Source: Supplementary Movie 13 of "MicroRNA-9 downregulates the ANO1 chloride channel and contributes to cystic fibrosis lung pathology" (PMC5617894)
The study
The authors examine the chloride channel ANO1 and the microRNA miR-9 in cystic fibrosis (CF) airways. They test an oligonucleotide, ANO1 TSB (target site blocker), designed to cover the miR-9 site in the ANO1 mRNA, in cells and in CF mice.

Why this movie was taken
It belongs to a pair comparing mucus dynamics on tracheae of CF mice given control TSB or ANO1 TSB; this is the ANO1 TSB one. The mice are males homozygous for F508del-CFTR, 8 weeks old, given TSB intranasally (10 mg/kg, once a week for two weeks) and killed seven days after the last dose. The trachea is filmed ex vivo with 1 µm yellow-green fluorescent beads, shown in greyscale as small bright dots. Single panel; the large bright patch is not identified. The printed clock runs from 0 to about 59 s over 111 frames; the legend says 250 frames per second with a 63× objective, which does not match that clock. Scale bar 50 µm.

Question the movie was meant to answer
Do beads on the trachea of a treated CF mouse move, and if so how fast and in what direction?

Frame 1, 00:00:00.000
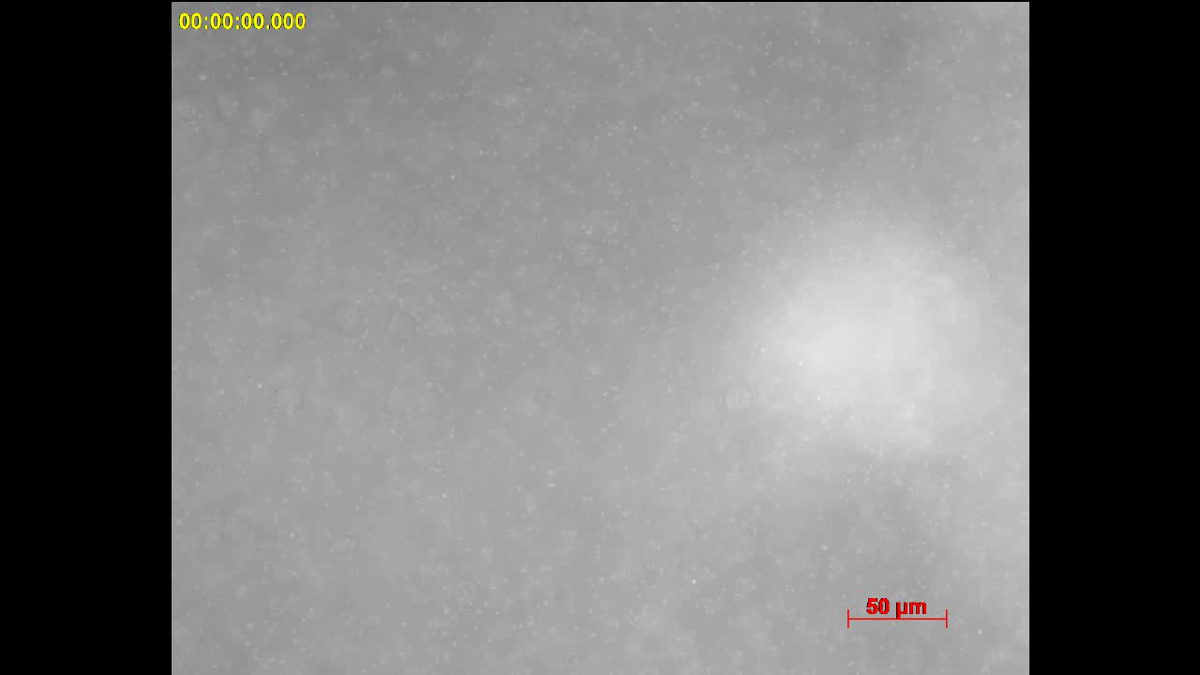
The inner surface of a mouse trachea is a self-cleaning epithelium: ciliated cells beat in a thin periciliary liquid and propel the overlying mucus toward the larynx, while secretory cells supply the mucus. Transport depends on hydration. Chloride leaving through apical channels draws water after it, keeping the liquid deep enough for cilia to beat and the mucus thin enough to move. F508del-CFTR is misfolded and largely fails to reach the apical membrane, so this route is nearly lost. ANO1, a calcium-activated chloride channel, offers a bypass; the TSB covers the miR-9 site on its mRNA, which should relieve repression and raise ANO1 protein. The film tests the last step of that chain, whether the surface moves its load.

The 1 µm beads are passive tracers, and neither cilia nor ANO1 is visible here. At time zero the beads are scattered over the whole surface, mostly singly with some small groups. Sharp points lie among blurred discs and faint rings, so they probably sit at several depths in the liquid and mucus. No large raft or strand gathers them. The broad diffuse glow could be out-of-focus mucus, beads or tissue. One frame cannot reveal whether transport is active, or its direction.

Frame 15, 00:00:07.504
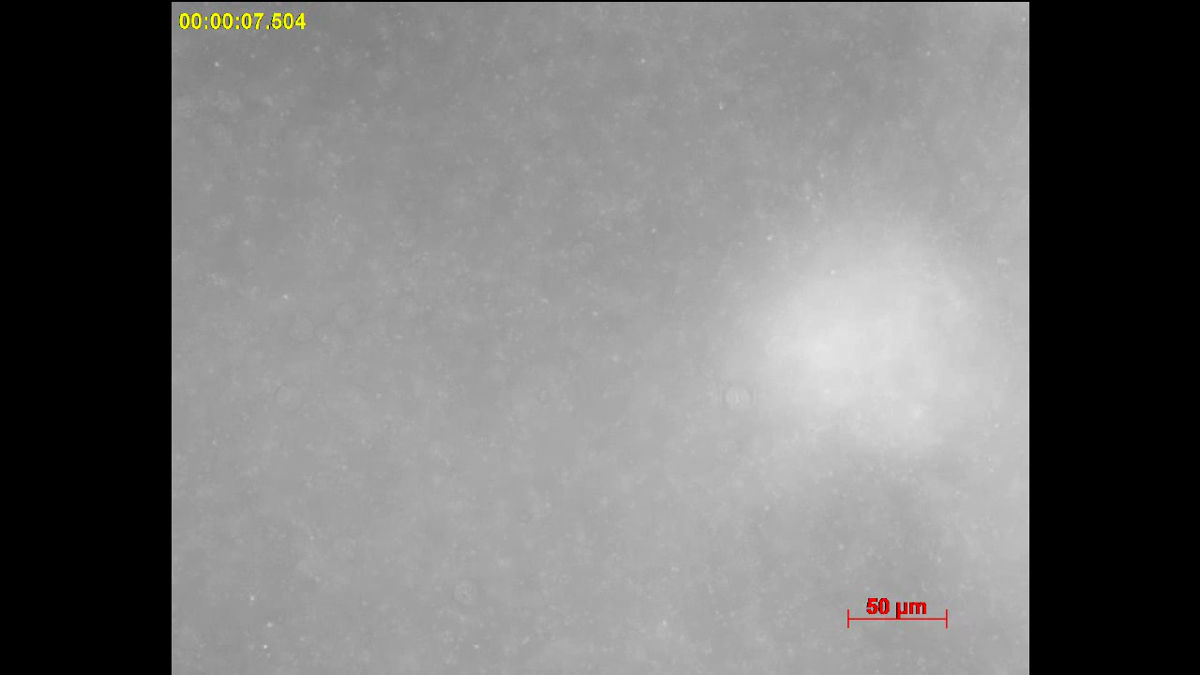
The liquid over the epithelium is already moving when the film opens, and it carries its beads along. Sharp beads that stay in view advance about 6 to 15 µm in 7.5 s, roughly 0.8 to 2 µm/s by the printed clock, where free diffusion in water would typically give under 4 µm. Fine beads all over the surface shift with them, fastest in the upper field and slowest below the glow. The upper and middle beads head toward the glow and the upper edge, while those along the lower edge turn slightly the other way, so the load moves as one gently spreading flow.

The diffuse patch and several faint rings keep their places, so the trachea is not sliding. Because the rings stay put, they are more likely debris in the light path or material stuck to the surface than suspended beads, which corrects my earlier reading.

Fine detail softens over the whole image, so the loss of many sharp points does not show clearance. Beating cilia in sufficiently hydrated liquid would produce this drift, but so could passive flow in the ex vivo preparation. Crediting ANO1 would require the control movie.

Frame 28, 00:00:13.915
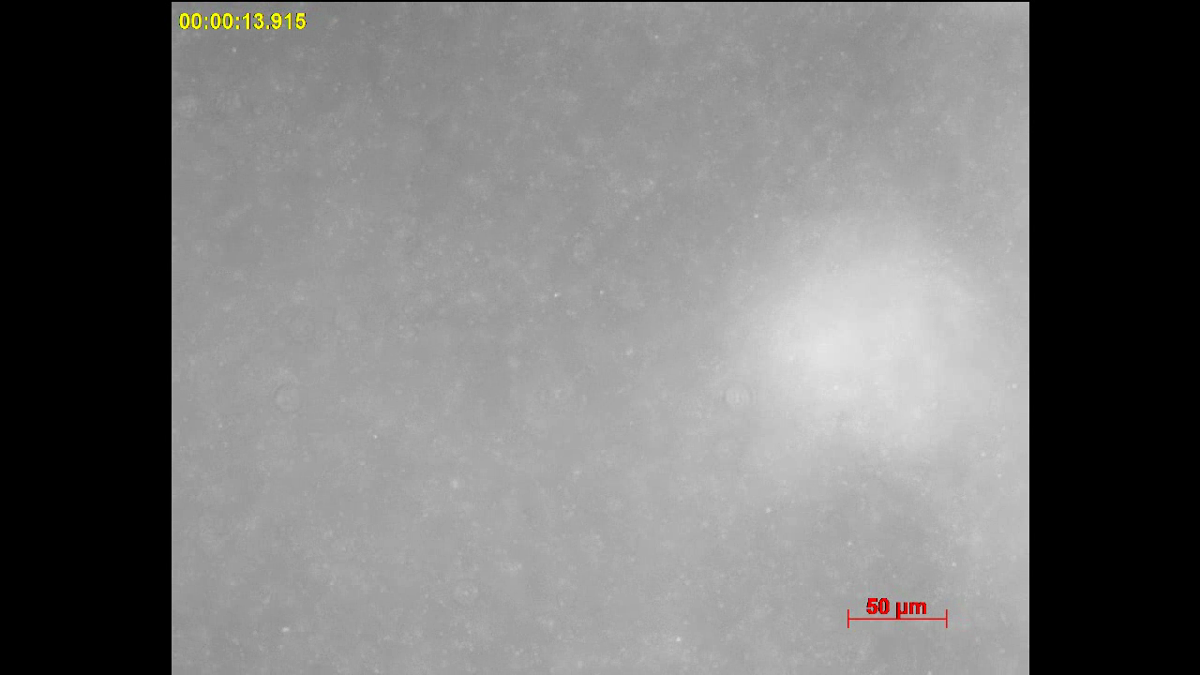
The liquid or mucus over the epithelium keeps carrying its beads slowly and in a coordinated way. Several beads stay in view and advance in small, fairly steady steps, mostly about 7 to 12 µm over this interval, or roughly 1 to 2 µm/s by the printed clock. That is farther than free diffusion would usually take a 1 µm bead, and neighbours share a heading, so this is directed drift at the same pace as before.

All the followed beads drift toward the side with the diffuse glow, but their paths fan out toward opposite edges of the field. The rings and glow stay in place, and rigid sliding of the trachea would not make paths diverge. Weak or uneven ciliary pumping could, as could bath flow around a curved surface.

Excised wild-type mouse tracheae carry particles at about 40 to 47 µm/s [PMC2654158, PMC8008965], so this is slow if the clock is right. The beads also jitter about their mean paths by roughly 1 µm per second, close to Brownian motion of a 1 µm bead in water. At the legend's frame rate that jitter would be far too violent for diffusion, so the printed clock is probably near the truth. The larynx's direction is unknown.

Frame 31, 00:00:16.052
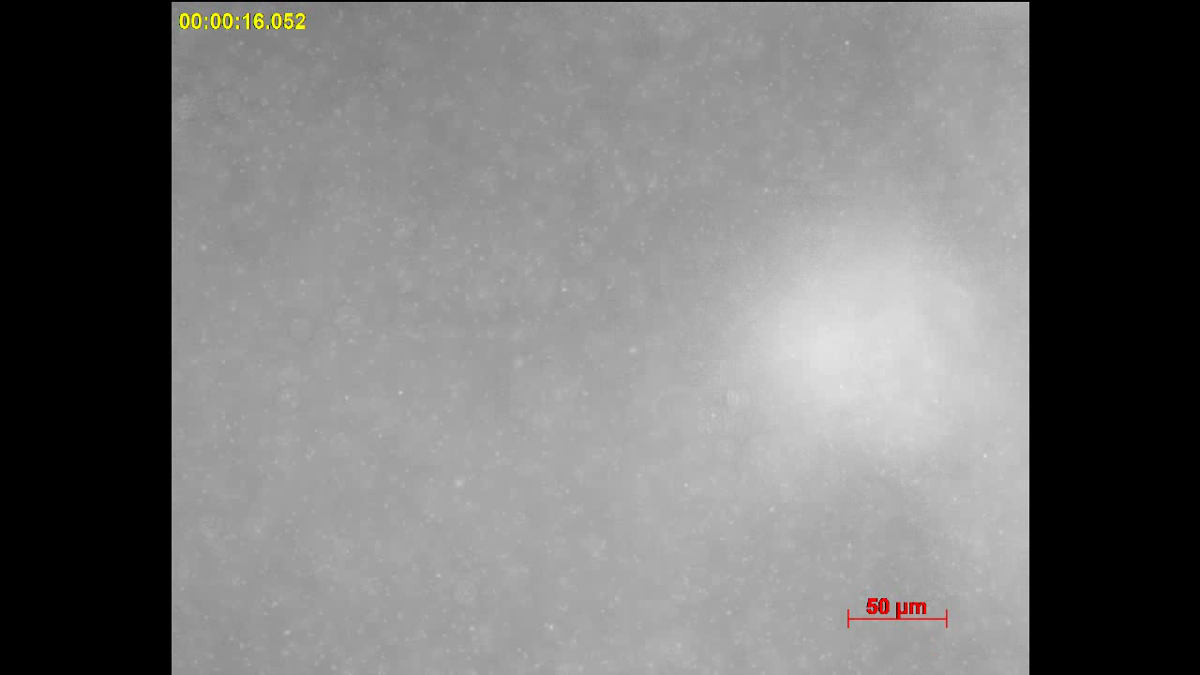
The fluid or mucus layer keeps moving at about the same slow pace, graded across the field. Three beads across the middle of the surface step about 2 to 3 µm toward the side with the glow, and upper beads about 4 to 4.5 µm, or roughly 1 to 2 µm/s by the printed clock. Two beads below the glow barely move, about 1 to 1.5 µm each. Steps this short are individually close to what diffusion could produce, so the evidence for drift is the shared heading and the way displacement grows roughly in proportion to elapsed time when compared with the last interval.

Neighbouring beads drifting at different speeds argues against the trachea simply sliding and suggests local differences in ciliary pumping, mucus resistance or depth in the liquid, with diffusion adding to the spread over so short a time.

Other sharp beads vanish while new ones appear as the whole field dims and recovers, so this turnover is probably a change in image quality. The many fine beads shift at much the same regional rates as the brighter followed ones, about 1.8 µm/s in the upper field and 0.7 µm/s below the glow. The followed beads are therefore representative of the visible load.

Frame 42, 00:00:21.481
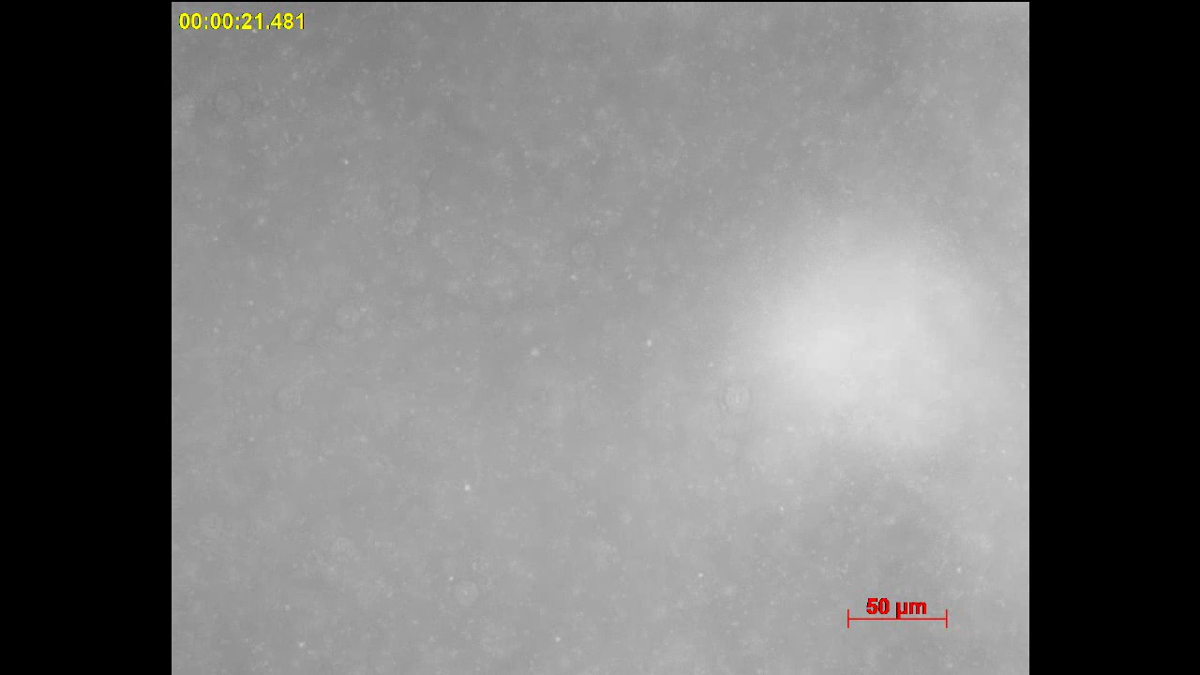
The liquid or mucus over the epithelium keeps carrying its beads at a slow, sustained pace. Three beads beside the glow advance about 8 to 9 µm, several lower ones about 5 to 7 µm and upper beads about 9 to 12 µm, or roughly 1 to 2.2 µm/s by the printed clock. Free diffusion in water would typically give about 3 µm, and the beads progress without obvious reversals, so drift now clearly dominates. A bead below the glow has moved about 5 µm, so that region is slower but probably not stuck, as the last note might have suggested.

The paths again fan apart, the upper beads veering one way and the lower ones the other. Differing ciliary beat directions could do this, but so could liquid spreading or thinning over a curved trachea, so divergence alone does not establish cilia as the motor.

Many fine beads have faded across the whole surface while the brighter ones stay sharp. The detail that remains still shifts with the drift, so a field-wide loss of image quality is likelier than beads individually leaving their depth.

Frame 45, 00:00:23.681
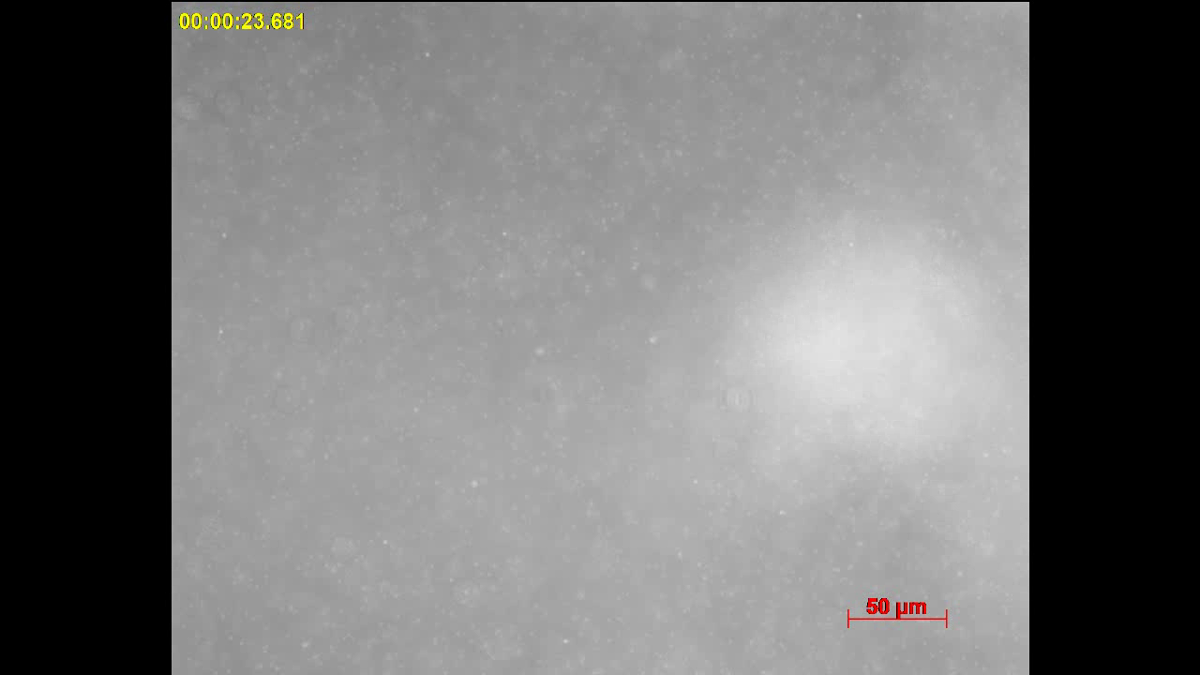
The liquid or mucus over the epithelium keeps drifting at the same slow pace, with no sign of stopping or accelerating. Beads between the tissue centre and the glow advance about 2 to 4 µm, roughly 1 to 2 µm/s by the printed clock. Beads below the glow move about 2 µm, almost at right angles to that heading, but diffusion alone could turn steps this short, and the last interval showed them moving mainly with the rest. Each step alone is near the diffusion range, but most headings continue those of the last interval.

One bead at the lower edge stays essentially in place while a neighbour advances about 4 µm. It may be caught on the epithelium or in more resistant mucus, or sit in slower liquid near the surface; one short interval cannot tell these apart.

Many fine beads are sharp again across most of the surface just after the whole field briefly brightens and returns. Their reappearance is therefore most likely an image-quality change, so bead loss and gain are a poor guide to clearance.

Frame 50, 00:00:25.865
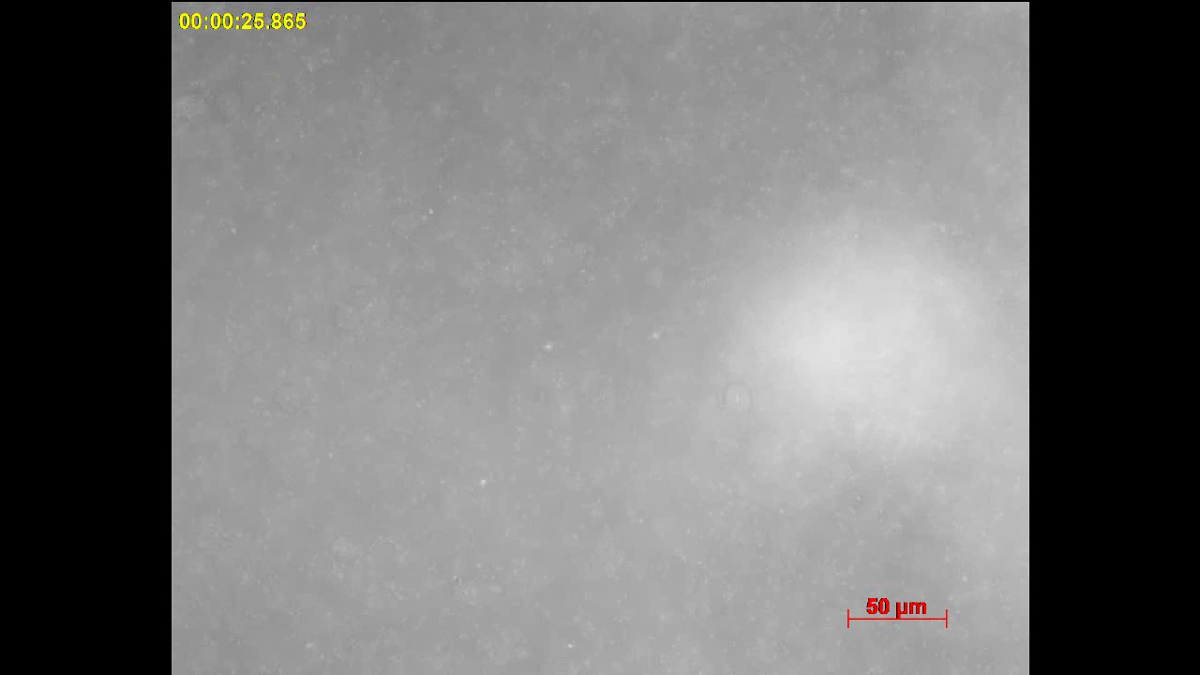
The liquid or mucus over the epithelium keeps carrying beads away from the far side of the field toward the glow, with no sign of stalling. Five beads spread over the surface advance about 3 to 5.5 µm, roughly 1.4 to 2.6 µm/s by the printed clock, while one beside the glow moves only about 2.5 µm. The bead in the middle of the tissue moves in two nearly equal steps on the same heading, as expected for steady drift rather than a brief jolt. The paths still fan apart. Both sharp beads near the lower edge now advance 3 to 4 µm, so the one that seemed fixed in the last note was probably only slow.

Fine beads fade again across the surface, which fits a focus or image-quality change. One bright bead appears in the upper field and then stays. With fresh images only about once a second, beads moving at tens of µm/s could go unmatched, so faster transport in another layer is not excluded.

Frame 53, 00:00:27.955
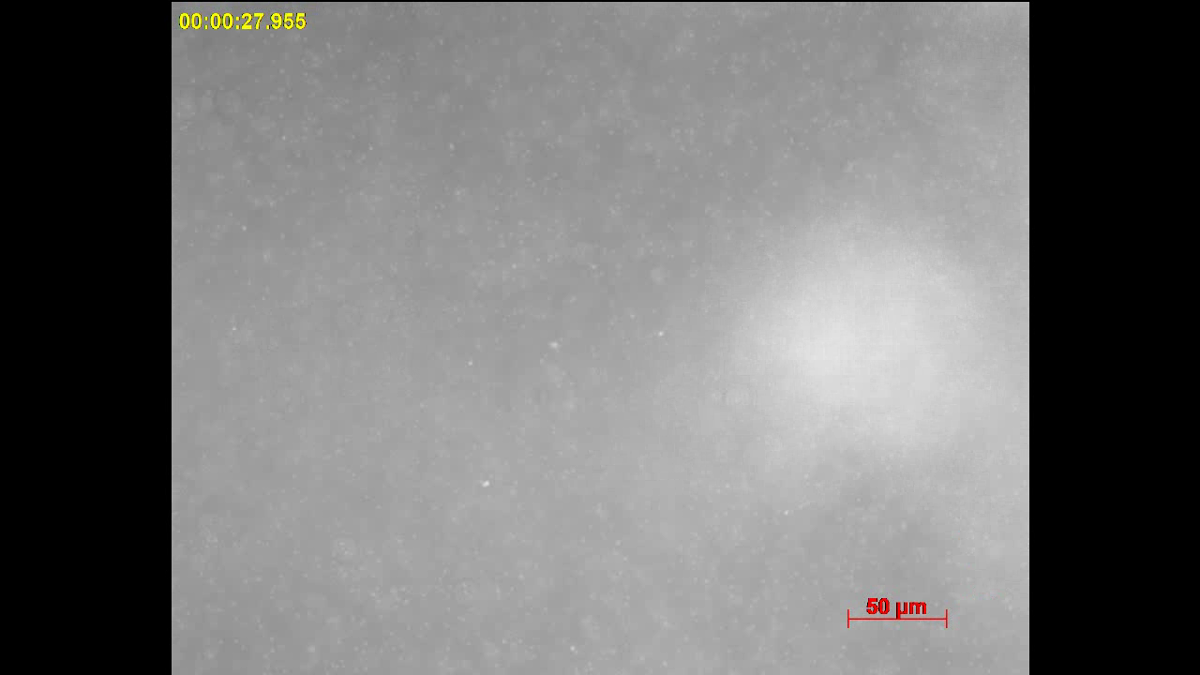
The liquid or mucus over the epithelium keeps drifting toward the glow, without stalling or speeding up overall. Two beads in mid-field advance about 3 µm each, beads below them and below the glow about 1.5 to 3 µm, and one at the far side about 5 to 6 µm, or roughly 0.8 to 3 µm/s by the printed clock. The upper bead nearer the source of the drift outpaces those downstream. A layer that spreads sideways would slow along its main path, which would fit the fanning seen earlier, but one fast bead may simply sit higher in the liquid, away from drag at the surface, or have been helped by diffusion.

Fine beads sharpen again across the tissue after another brief brightening of the whole field. The larger beads and the blurred disc keep their apparent size, so focus has probably not shifted, and the reappearance is not evidence of newly delivered load. The drift shows that the load moves, but neither what drives it nor whether ANO1 contributes.

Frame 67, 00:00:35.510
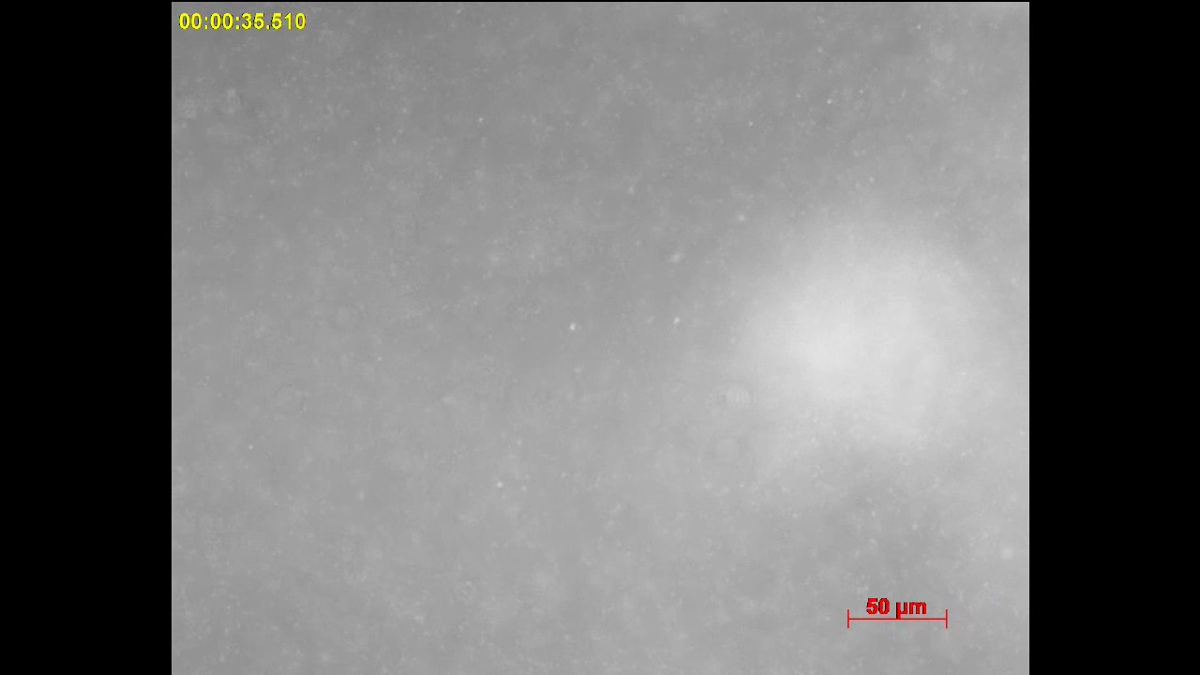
The liquid or mucus over the epithelium keeps drifting without reversal, and the interval is long enough to show a graded pattern of speed. Two sharp mid-field beads advance about 13 and 11 µm (1.4 to 1.8 µm/s by the printed clock), the lower bead about 7 µm, and one below the glow only about 4 µm, close to the diffusion range. An upper bead, probably the same one at both times, covers about 20 µm (2.6 µm/s). The paths still fan apart.

A blurred disc near the glow moves about 12 µm alongside the sharp beads and sharpens, so it is probably a suspended bead at another depth. Its matching speed weakens my suggestion that depth explains fast beads, and favours regional differences in ciliary pumping, mucus resistance or bath flow. The unreversed progress suggests viscous flow rather than tethering to an elastic gel, though roughly one-second sampling could miss brief recoil.

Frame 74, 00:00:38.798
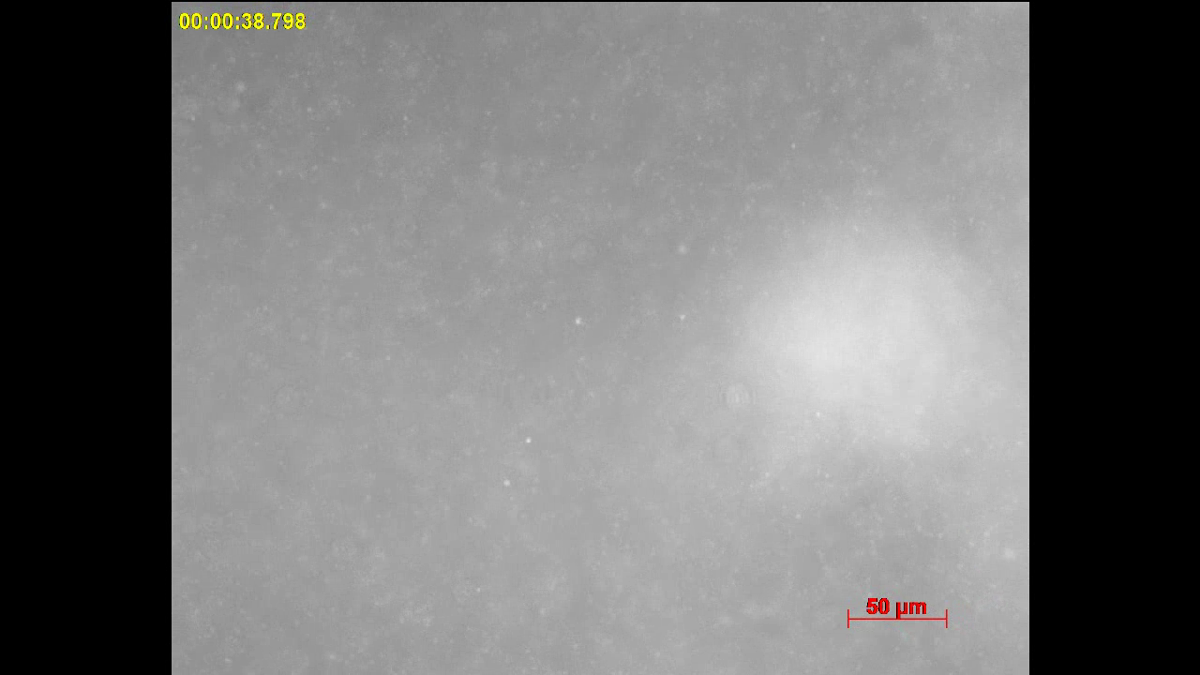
The liquid or mucus over the epithelium keeps drifting toward the glow at its usual average pace. The two sharp mid-field beads advance about 4 and 3.5 µm, the blurred bead above them about 5 µm and the lower bead about 4 µm, or roughly 1 to 1.6 µm/s by the printed clock, and upper beads about 5.5 to 6 µm. The bead below the glow moves only about 2 µm, so the regional speed pattern persists.

Most beads across the field, including the mid-field ones, cover more of their distance in the first step and less in the next two. The long and short steps average out, so they are more likely uneven timing or image sampling than a drop in ciliary drive or bath flow.

A new sharp bead appears beside the lower one late in the interval, probably by entering the focal layer, since no clear path leads to it. Other fine beads come and go, so their turnover still says little about clearance.

